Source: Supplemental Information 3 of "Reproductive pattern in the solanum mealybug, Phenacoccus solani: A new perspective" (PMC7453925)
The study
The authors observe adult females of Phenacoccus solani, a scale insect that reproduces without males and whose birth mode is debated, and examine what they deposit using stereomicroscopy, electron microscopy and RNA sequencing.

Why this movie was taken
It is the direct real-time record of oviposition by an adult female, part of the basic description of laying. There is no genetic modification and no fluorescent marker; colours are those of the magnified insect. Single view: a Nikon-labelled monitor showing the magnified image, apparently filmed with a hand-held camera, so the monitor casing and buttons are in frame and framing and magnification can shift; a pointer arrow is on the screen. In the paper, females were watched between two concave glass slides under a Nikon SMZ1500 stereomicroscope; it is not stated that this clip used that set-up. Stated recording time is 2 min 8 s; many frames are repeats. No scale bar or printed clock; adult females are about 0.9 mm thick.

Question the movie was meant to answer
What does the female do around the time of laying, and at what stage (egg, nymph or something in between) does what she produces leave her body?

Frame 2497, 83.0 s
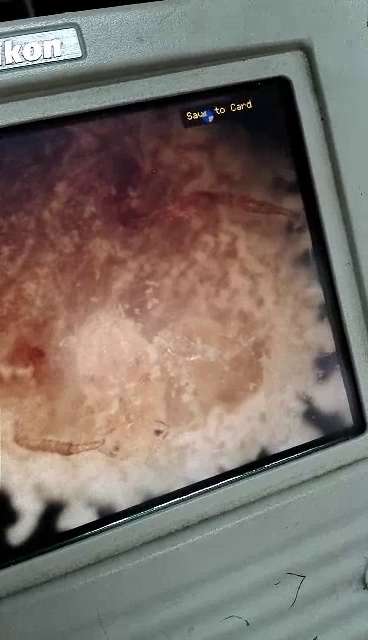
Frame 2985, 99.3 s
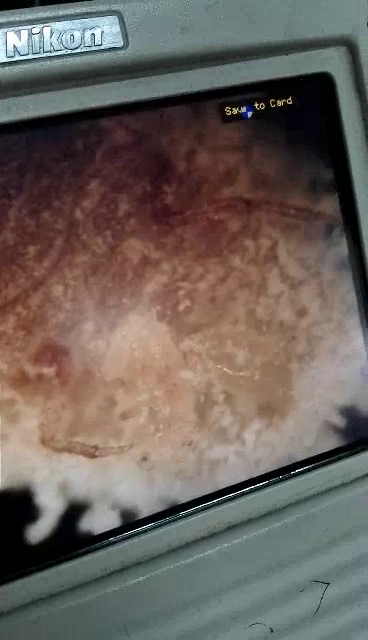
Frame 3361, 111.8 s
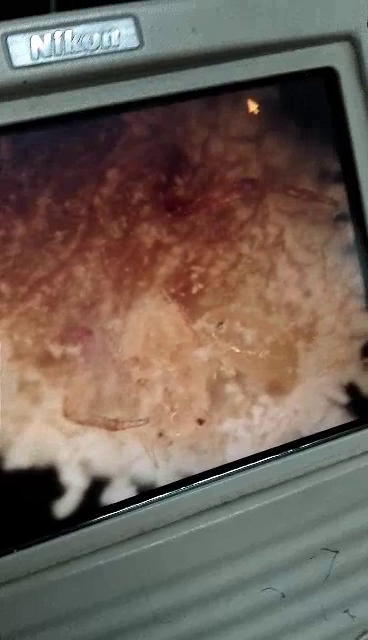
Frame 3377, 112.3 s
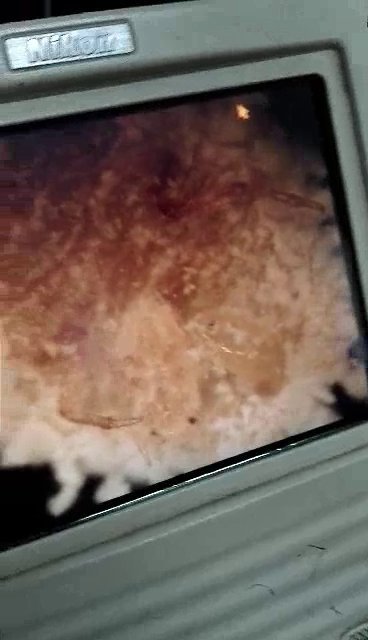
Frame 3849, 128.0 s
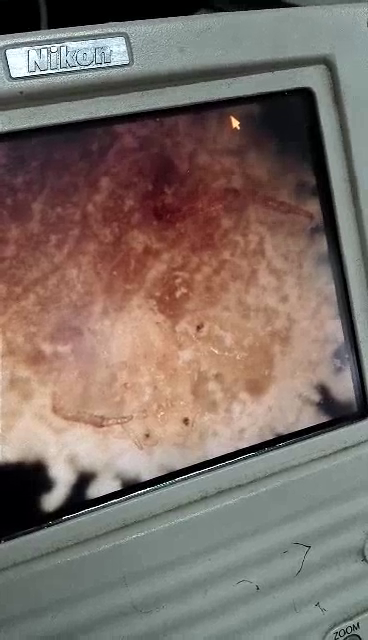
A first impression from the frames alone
A second smooth-outlined body with one dark mark becomes recognisable between about 91 and 102 s, probably not through focus alone. Seen: up to 91 s the patch carries a bright thread and a straight pale line, with no dark mark near the thread's inner end, although the thread is sharp. At 99.3 s the thread is again sharp, the straight line is gone and no mark is evident. At 102.4 s a dark mark stands at the inner end and a smooth curved headward outline is visible; both last to the end. Because the thread was already in focus, improved focus is a poor sole explanation. Inference: a second, wax-free young may have turned or been uncovered so that one eye shows. If the mark is an eye, its head points into the mother, opposite to the first young. The mother's abdominal tip with debris or pigment is the main alternative. The change falls partly in the poorly focused 92–98 s.

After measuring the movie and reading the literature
An eye spot shows on a fresh egg
In this one clip, a smooth egg-sized body under a mealybug mother shows a dark spot, very probably an eye, within about a second, during the period in which the authors say an egg is being laid.

What cannot be tested comes first: this is one event in one clip, no second eye or legs are seen, the vulva is not visible, and the film stops before hatching. Outward sliding of the egg was tested and not supported.

Seen. In a patch beside the first eyed young a dark mark appears. Its contrast exceeds 0.2 in 0 of 86 sampled frames from 80.5 to 100.5 s, and in 111 of 111 from 102 s on. The change takes about one second, from a faint brown mark at 100.8 s to near-black at 102.0 s, without sliding. The first young's eye was visible in 44 of 50 frames at 80.5-92 s, all without the mark; in frames of matched sharpness the mark measures 0.050 before and 0.376 after. So the first reader was right that general focus is a poor sole explanation. At 92-98 s the control eye is also invisible, so those frames say nothing.

The order of events matters. The straight pale line has gone, and the white patch has reached its final place, by 98-99.8 s; the mark comes later, with the body still. Fine texture nearby jumps from 1.92 to 3.22% just before the mark. Better focus at that depth, or wax parting, may therefore have set the moment, even though texture later falls to 2.3-2.5% while the mark is strongest. The cause is untested.

Identity. The body is about as long as the first young, smooth-edged, and carries a looped glint like eggs in Figs. 3C and 4A; Fig. 4F labels a similar object with a dark spot 'Newly laid egg'. Late in the clip mark and body drift together by 3-6 px while two maternal regions shift by 1 px or less. I put a fresh egg with one eyespot at 78%. 'Wax-free' is doubtful, since pale strands cross it, and 'turned or uncovered' is open.

Known. The legend says eggs are produced from 1'30" to 2'08", which covers this moment. In P. solenopsis ripe ovarian eggs already have eyes (PMC4015398). What is left as new is only the timing of the eye's appearance in this egg.

A tail-first exit remains possible but weak: no sliding was seen, the thread shifted out and then back, and Figs. 4A and 4F appear to disagree. Filming several eggs from first appearance to hatching would decide. This is an ordinary, expected event and is scored low.

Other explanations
1. Focal depth or exposure decides the time of appearance: about 35% as a contributor, 10% as sole cause. For: texture and colour jump at 99.8-100.8 s and the body is then still. Against: 44 frames at 80.5-92 s with the first young's eye visible and the mark absent; strong mark later at texture close to the earlier level. The control eye may lie at another depth.
2. Gap between wax strands, or debris stuck to the body: about 12%. For: one mark, split by pale strands, no body movement when it appears. Against: lasts 26 s and moves with the body.
3. Maternal abdominal tip with pigment: about 7%. For: lies at her hind end, outer brown end meets her wax. Against: moves relative to two maternal regions, free outline, shell-like glint.
4. Debris drifting in: under 3%; no approach seen.
5. Splice or compression: under 5%; blocks at 99.9 and 101.06 s, but the mark is in 111 of 111 later sampled frames.

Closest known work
PMC7453925 (opened in full): same clip, same event, stills of eyed fresh eggs; left over is only the second-scale time at which the eye shows. PMC4015398 (opened, passages): ripe eggs in the ovaries of mated Phenacoccus solenopsis already have eyes and body segments, so an eyed egg at laying is expected in the genus; no laying sequence in these passages. PMC3016965 (opened, passages): 96.5% of P. solenopsis offspring produced as crawlers, 3.5% as eggs; no exit sequence there. PMC8313506 (opened, passages): defines complete ovoviviparity. PMC10752213 (opened, passages): complete ovoviviparity in another mealybug. PMC10114408 (search opening only): birth orientation in ichthyosaurs, remote.

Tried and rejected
Sharpness as sole cause: matched-frame test, 0.050 against 0.376. Mark elsewhere in the patch earlier: none above 0.175 at 80-100 s, maxima at the search edge. Mark sliding in: no. Outward slide of the body: not supported. The thread moved from u 70 to 81 but was back at 66 by 112-128 s, the white patch was if anything 6 px further out before (match only 0.58), and a maternal region itself shifted 7 px in v between those times. The thread also moves against the mark after 102 s (u 81 to 66, mark 51 to 46), so it is not a fixed body mark, as a reflection would behave. Measurements before 80 s were abandoned (registration 0.4-0.65).

